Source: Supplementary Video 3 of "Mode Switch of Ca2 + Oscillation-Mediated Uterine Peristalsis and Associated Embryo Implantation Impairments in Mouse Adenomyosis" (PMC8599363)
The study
The authors cut mouse uteri crosswise into living slices 250 µm thick, keeping the inner circular and outer longitudinal smooth muscle layers, and film their spontaneous movement and calcium signals. They compare mice given tamoxifen as newborns (a model of adenomyosis, in which endometrial tissue lies within the muscle) with mice given vehicle only.

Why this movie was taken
It is the original recording behind part of a trace from a vehicle-treated control CD-1 mouse at about postnatal day 55 (adult, in estrus). It shows one whole slice, from the half of the uterus nearer the ovary, in a perfusion chamber at about 33°C. Imaging is label-free (described as phase contrast), with no calcium dye, so grey level does not report calcium. The paper measures the area of the whole slice over time. Single panel, 1 frame per second; the printed clock (apparently min:s) runs from 00:00 to 02:40. Scale bar 500 µm. The frames carry no treatment label; the group is taken from the caption.

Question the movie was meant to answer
Does the slice change size or shape without stimulation, and if so, when, where and in what temporal pattern?

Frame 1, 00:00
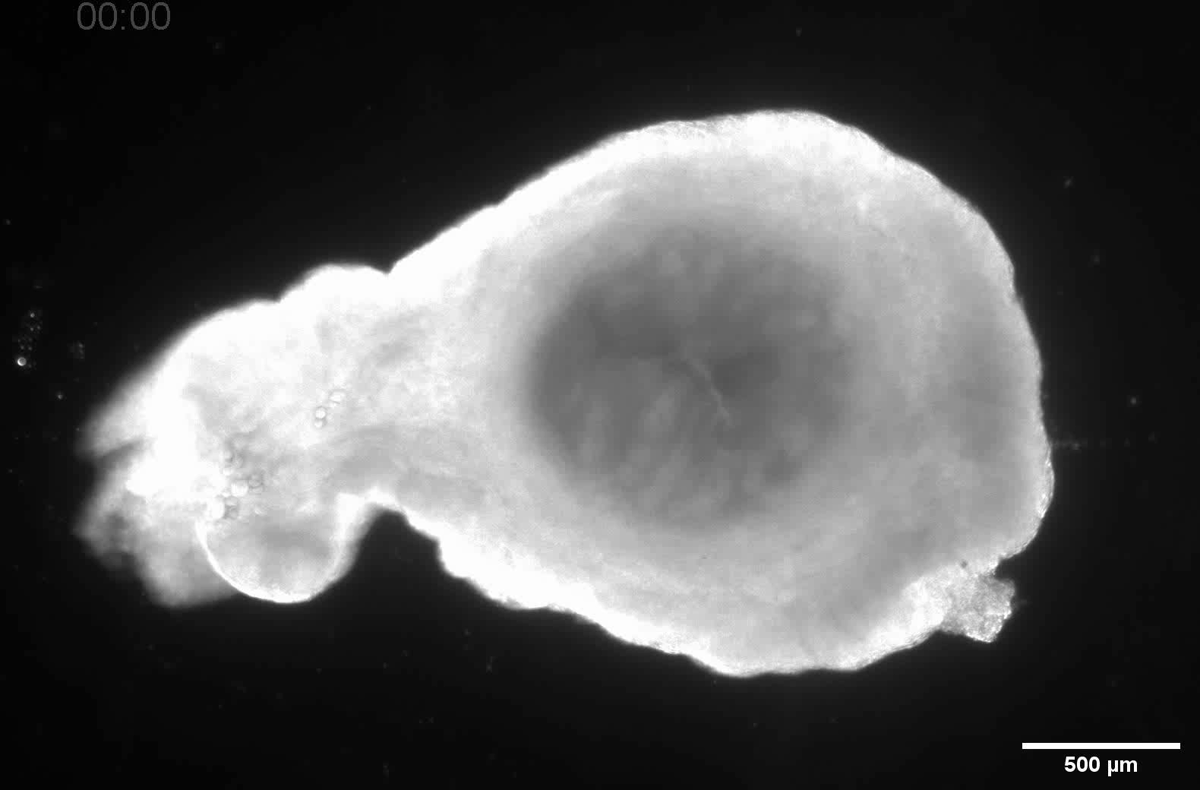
This living cross-section of a control mouse uterus keeps its wall layers in their natural arrangement. The dense core, about 1 mm across, is most likely endometrium, and the thin crooked line at its centre is probably the collapsed lumen. The paler surrounding wall should contain the circular muscle, then the longitudinal muscle beneath the serosa, though no sharp boundary separates them here. The tapering extension is probably mesometrium, the ligament that carries vessels and nerves to the uterus; the small refractile spheres on it look like fat cells or lipid droplets.

In uterine muscle generally, spontaneous depolarisation opens L-type calcium channels, and calcium activates myosin through calmodulin and myosin light-chain kinase. Gap junctions spread the excitation, so many cells shorten together, then relax as calcium is cleared. Circular fibres lie mostly in the plane of the slice and should squeeze the ring around the core, whereas longitudinal fibres are cut across, so their shortening would act mainly through the slice's thickness.

The recording asks whether this muscle contracts without added stimulus, now that it is cut off from the ovary and central nervous input. The outline is smooth and broadly rounded around the core, but one frame cannot show whether the muscle is resting or holding tone; this is the reference shape.

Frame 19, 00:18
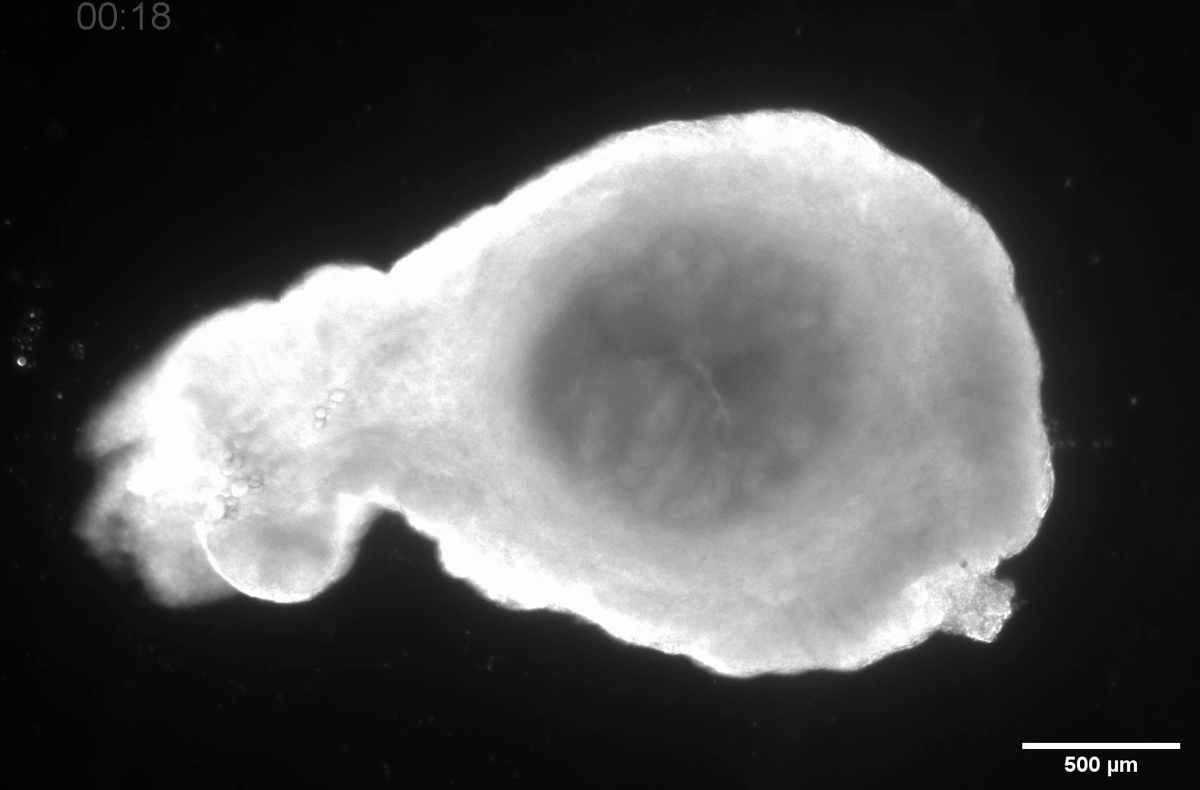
The muscle makes no contraction in these 18 seconds, but it is not quite at rest: the whole slice widens slowly and steadily by about 0.2% in area. The serosal outline therefore eases outward by only a few micrometres, too little to see by eye, while the wall, the mesometrial attachment and the endometrium otherwise keep their places. The finer detail in the core, including a crisper lumen, is mostly recovery from image compression in the first frame.

Uterine muscle generally works in bursts, with silent intervals in which potassium conductances hold the membrane below the threshold for L-type calcium channels and myosin light-chain phosphatase keeps myosin mostly inactive. This interval fits that, and the slow widening is probably the tail of relaxation from a contraction before filming began, although settling of the slice after mounting could look the same. Small local calcium events that fail to spread would go unseen without a dye.

The pale streaks radiating through the core are probably endometrial glands or folds, which supports reading it as endometrium.

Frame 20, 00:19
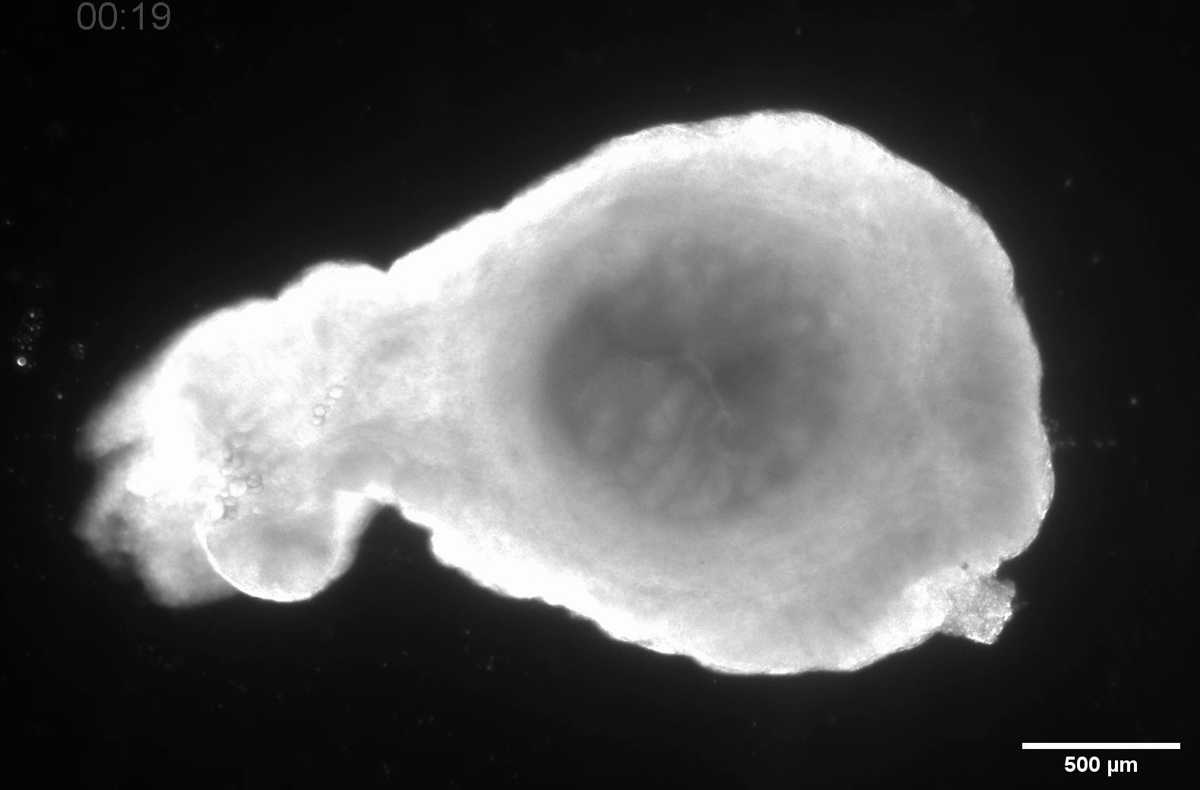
The quiet interval ends here: the muscle begins to contract without added stimulus. Within one second the endometrial border facing the mesometrium moves inward by a few tens of micrometres, the core looks smaller, and the paler wall beside it widens. The nearby serosa on one flank slides toward the mesometrial junction, while the outer wall on the far side barely moves. The mesometrium and its droplets shift only slightly, so the slice is deforming rather than drifting.

Circular fibres shortening around the core would do this, since muscle keeps its volume and thickens inward as it shortens. The speed suggests action potentials admitting calcium into many coupled cells nearly together, though neither is measured. The larger displacement on the mesometrial side may mean activation began there, or only that this wall is freer to move; one frame per second cannot separate them. The fainter lumen could be compressed, or tilted out of focus as the slice thickens.

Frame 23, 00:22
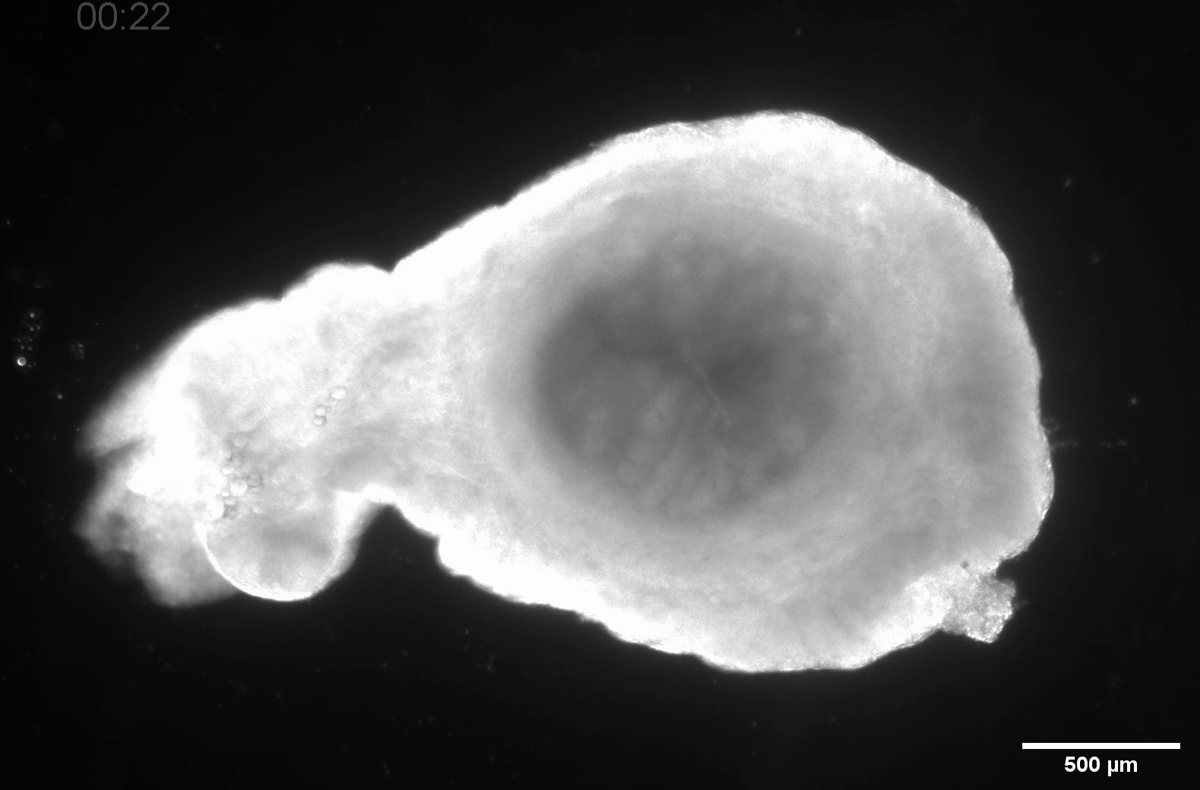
The contraction first tightens and spreads, then starts to relax. At 00:20 the far side joins in: the endometrial border away from the mesometrium, which had barely moved at 00:19, comes inward by some 25 µm in all, and the far serosa slides about 15 µm along the wall. By 00:21 the core has lost about 9% of its area and the whole slice about 1.1%, its smallest so far. By 00:22 the core is widening again, the border facing the mesometrium has yielded by roughly 20 µm, the flank serosa has slid back from the junction, and the outline has just begun to reopen.

Movement that begins beside the mesometrium and reaches the opposite wall about a second later fits excitation passing around the ring of circular fibres through gap junctions. In the non-pregnant rat uterus, activity travels along the horn at a few millimetres per second (PMC10973447), fast enough to cross this slice in about that time. A late mechanical pull on the far wall could look similar. The loss of area means the slice probably thickens, as muscle keeps its volume. The reversal probably marks the first fall in tension, though calcium and myosin activity are unmeasured.

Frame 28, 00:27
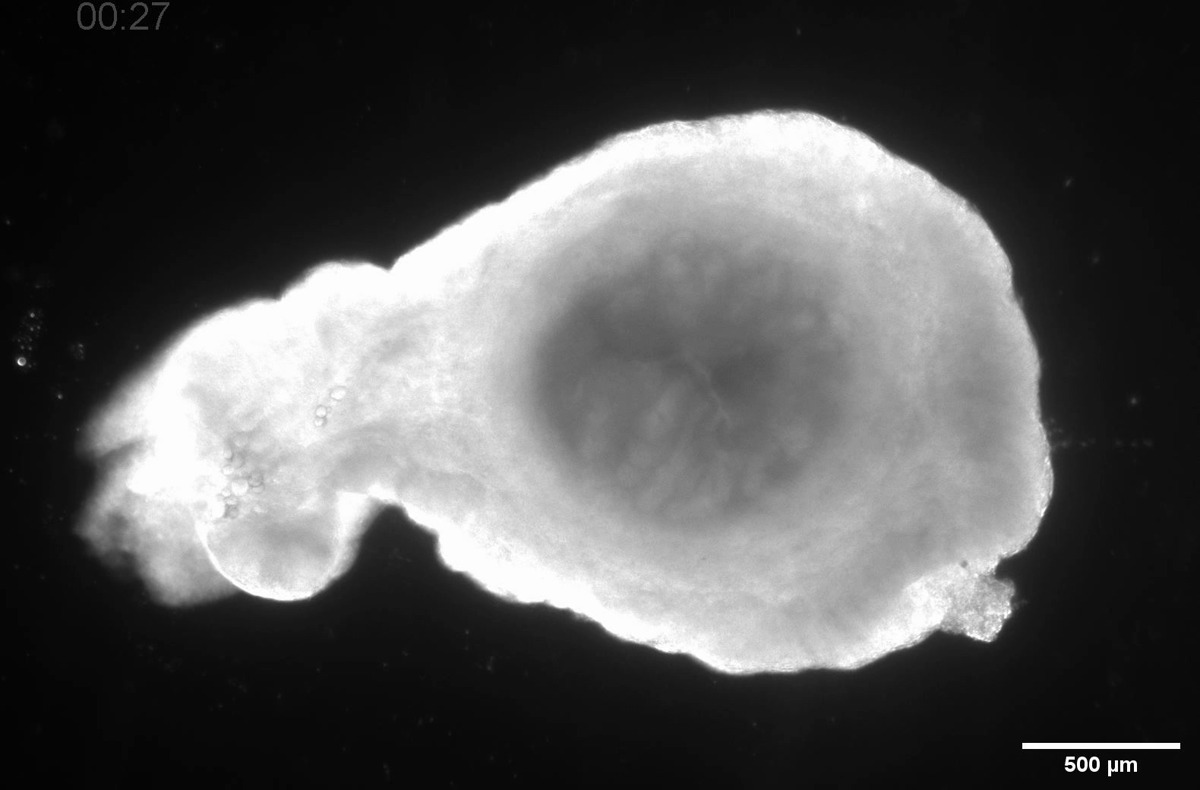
The muscle relaxes for four seconds, then begins a second contraction at 00:27. From 00:22 to 00:26 the core recovers about 40% of the area it lost and the outline reopens by about 0.3% of the slice area, both slowing as they go; the far-side endometrial border eases outward as well as the mesometrial one. This fits calcium clearance and myosin dephosphorylation, with the stretched wall recoiling, although none of these is measured.

At 00:27 the wall between the mesometrium and the core slides about 15 µm toward the opposite mesometrial notch, and the notched flank serosa follows it toward the junction. The endometrial border there moves in by a few micrometres, while the far wall shifts only slightly. The new contraction has therefore started before relaxation is complete, about eight seconds after the first began, and its first movement is again beside the mesometrium. That agrees with a starting site on this side, from which excitation has not yet recruited the rest of the ring, although a softer wall there could also show movement first.

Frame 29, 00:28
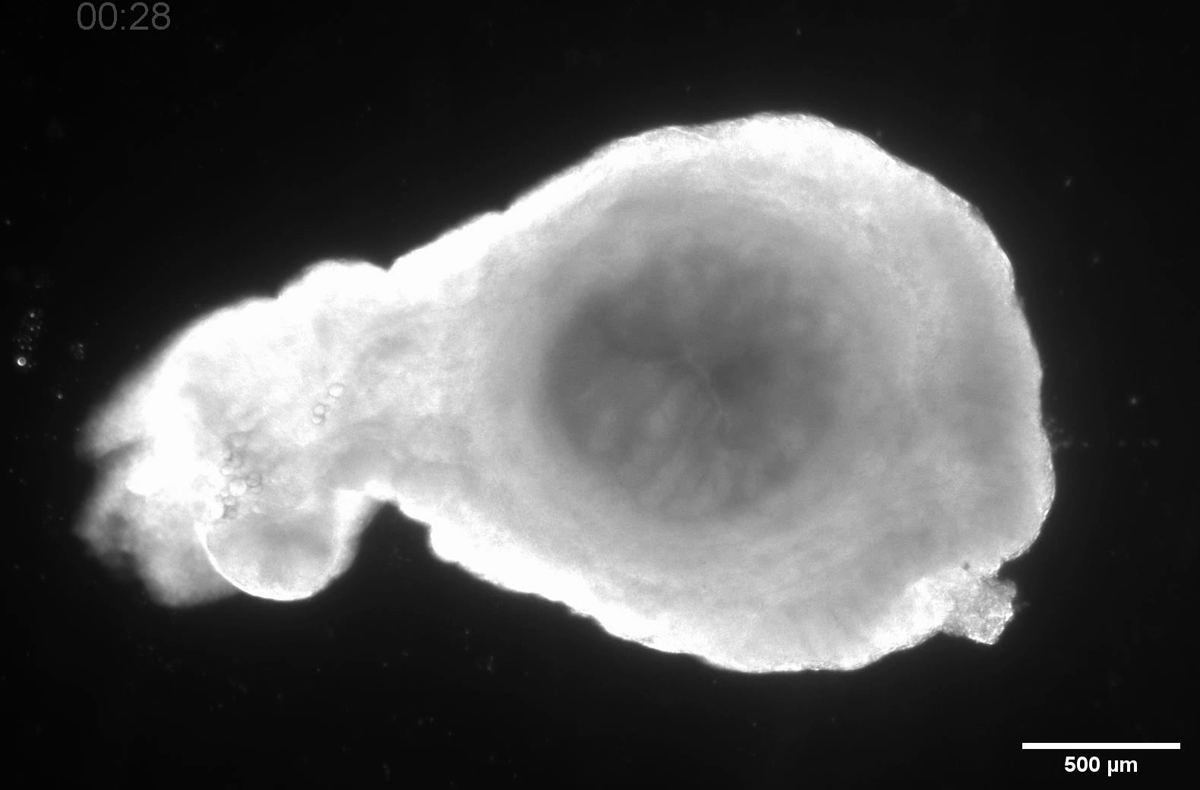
The contraction that began beside the mesometrium at 00:27 now takes over the whole ring, still without added stimulus. Within one second the endometrial border facing the mesometrium moves inward by about 30 µm, the border on the far side by some 20 µm, and the core loses about 5% of its area. The notched flank serosa slides several tens of micrometres toward the junction, and the opposite flank puckers inward. The lumen stays nearly in place as the core narrows around it, while the far serosa and mesometrial droplets move only slightly, so the ring is squeezing rather than the slice drifting.

Coupled circular fibres have probably fired a new burst of action potentials, after recovering enough for L-type channels to reopen. The order, mesometrial wall first and the rest within about a second, resembles the first contraction and suggests the same region leads. In late pregnant rat uterus most excitation starts at placental sites on the mesometrial border (PMC6046083), but this uterus has no placenta, and a more compliant wall on that side would look similar. Two contractions about eight seconds apart do not yet establish a rhythm.

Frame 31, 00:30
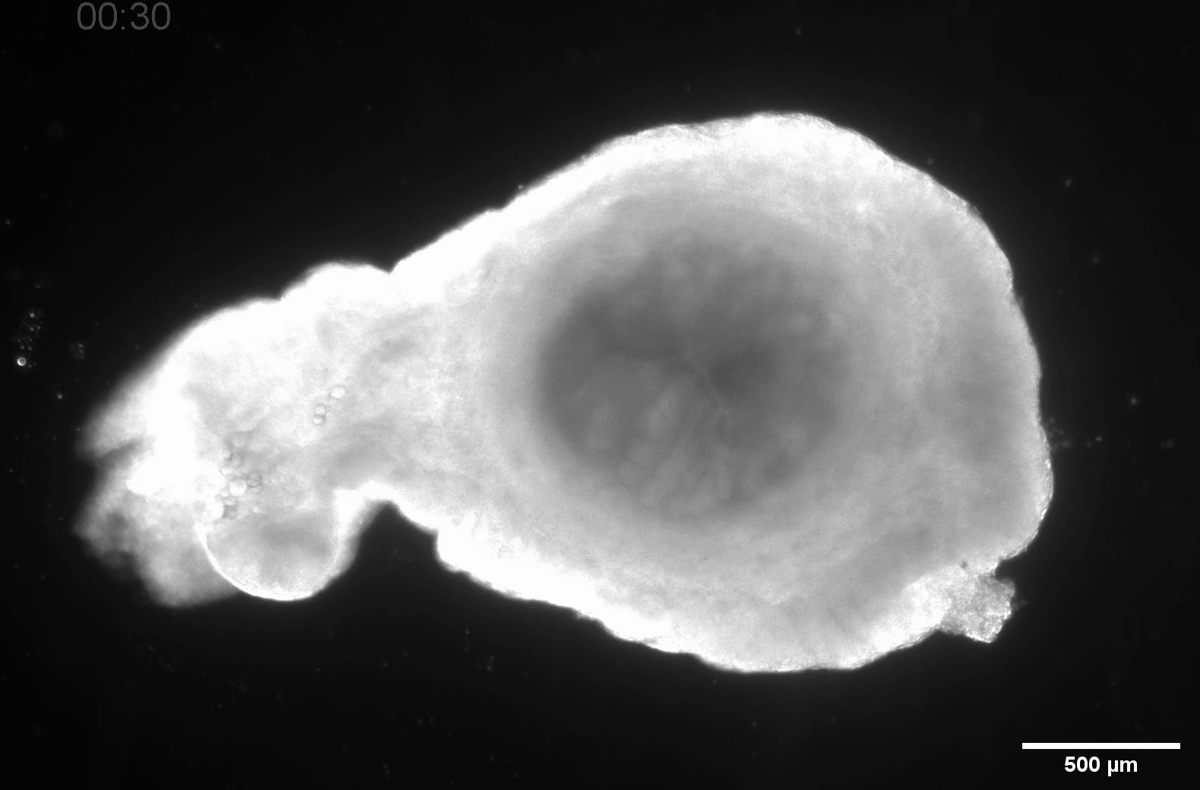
The second contraction peaks at 00:29 and then starts to relax. At 00:29 the core is about 10% smaller than at rest and the whole slice about 1.7% smaller, a deeper low than the first contraction reached because this one began before the slice had reopened. By 00:30 both are recovering: the endometrial border facing the mesometrium moves back by 10 µm or more, the far-side border by a similar amount, and the notched flank serosa slides some 30 µm away from the junction. The outline begins to reopen in the same second as the core.

This stepwise addition resembles summation: a second activation adds its shortening to tension or deformation left by the first. Core and outline turning together makes ordinary relaxation the simplest reading of the reversal, with calcium clearance, falling myosin activity and elastic recoil probably all contributing. There is no need for a second group of fibres to pull the core open, although one-second sampling could hide small differences in timing around the ring.

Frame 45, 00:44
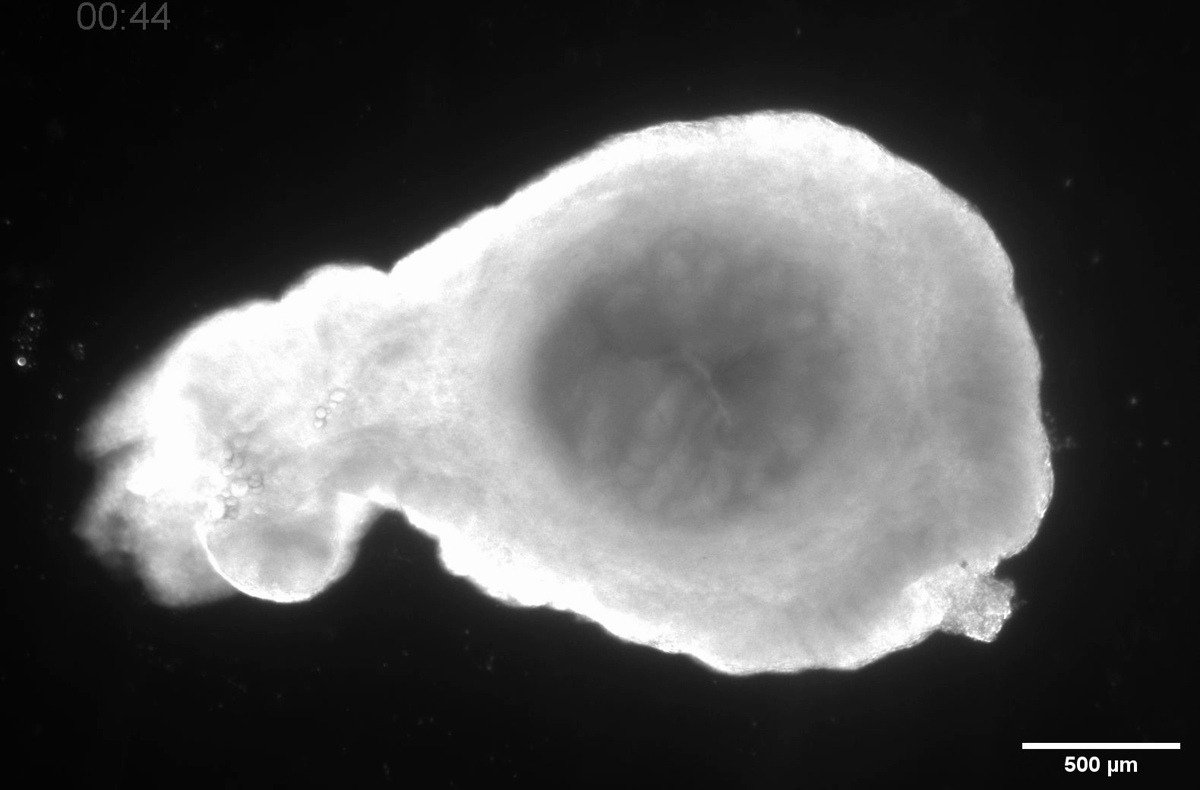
The muscle relaxes continuously for 14 seconds, with no third contraction. The endometrium re-expands by roughly 15 µm toward the mesometrium and the lower flank, the serosa there bulges back outward by a similar amount, and the far wall and mesometrial droplets hold nearly still. The lumen becomes crisper, as expected if the core is less compressed or has settled back into focus. No squeeze comes near 00:35, so the first eight-second interval did not set a regular rhythm; the slow tail that follows each squeeze would have revealed one between frames.

The recovery is one slowing curve, quick in the first seconds and gradual afterwards. The core regains half of its lost area about 3 seconds after the peak, but the outline takes about 8 seconds. The core may reopen sooner because soft endometrium springs back as the surrounding fibres yield, while the outer wall either holds tension longer or recoils more slowly. Calcium clearance, myosin dephosphorylation and elastic recoil would give this kind of course, and potassium conductance or slow recovery of the pacemaking region may keep it silent; none is measured here.

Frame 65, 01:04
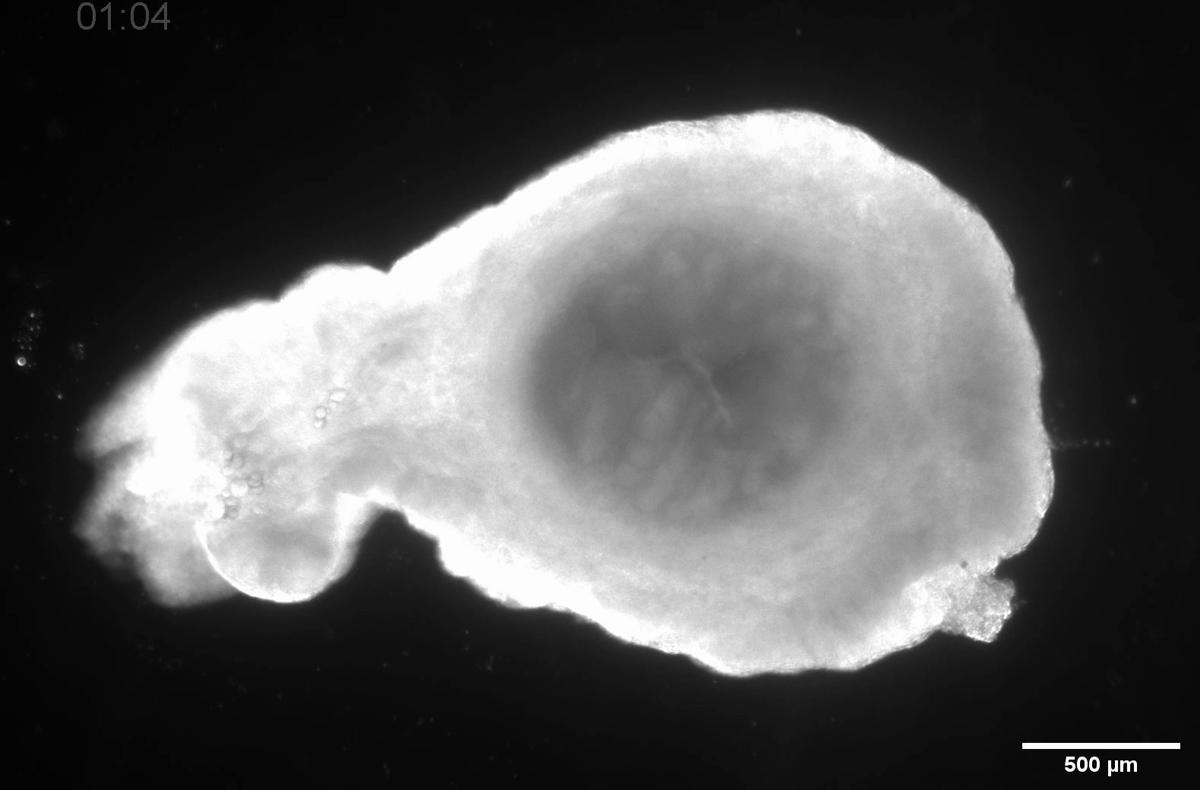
The muscle stays in a long quiet phase while it goes on relaxing ever more slowly. Over these 20 seconds the whole slice regains about 0.4% of its area, the endometrium eases by about 5 µm toward the mesometrium, and the serosa of the lower flank by a similar few micrometres, while the folds keep their arrangement around the lumen. The reopening is smooth throughout, so no contraction interrupts it.

The slice is still about 0.2% smaller than just before the first contraction, so recovery is slow but not finished. This fits muscle settling toward its resting length as elastic recoil is used up, though fading active tone could contribute. About 37 seconds have passed since the second contraction began. Two contractions eight seconds apart followed by this silence look more like a short burst than a regular beat, as is common in uterine muscle, where potassium conductances probably hold the membrane below threshold between bursts.

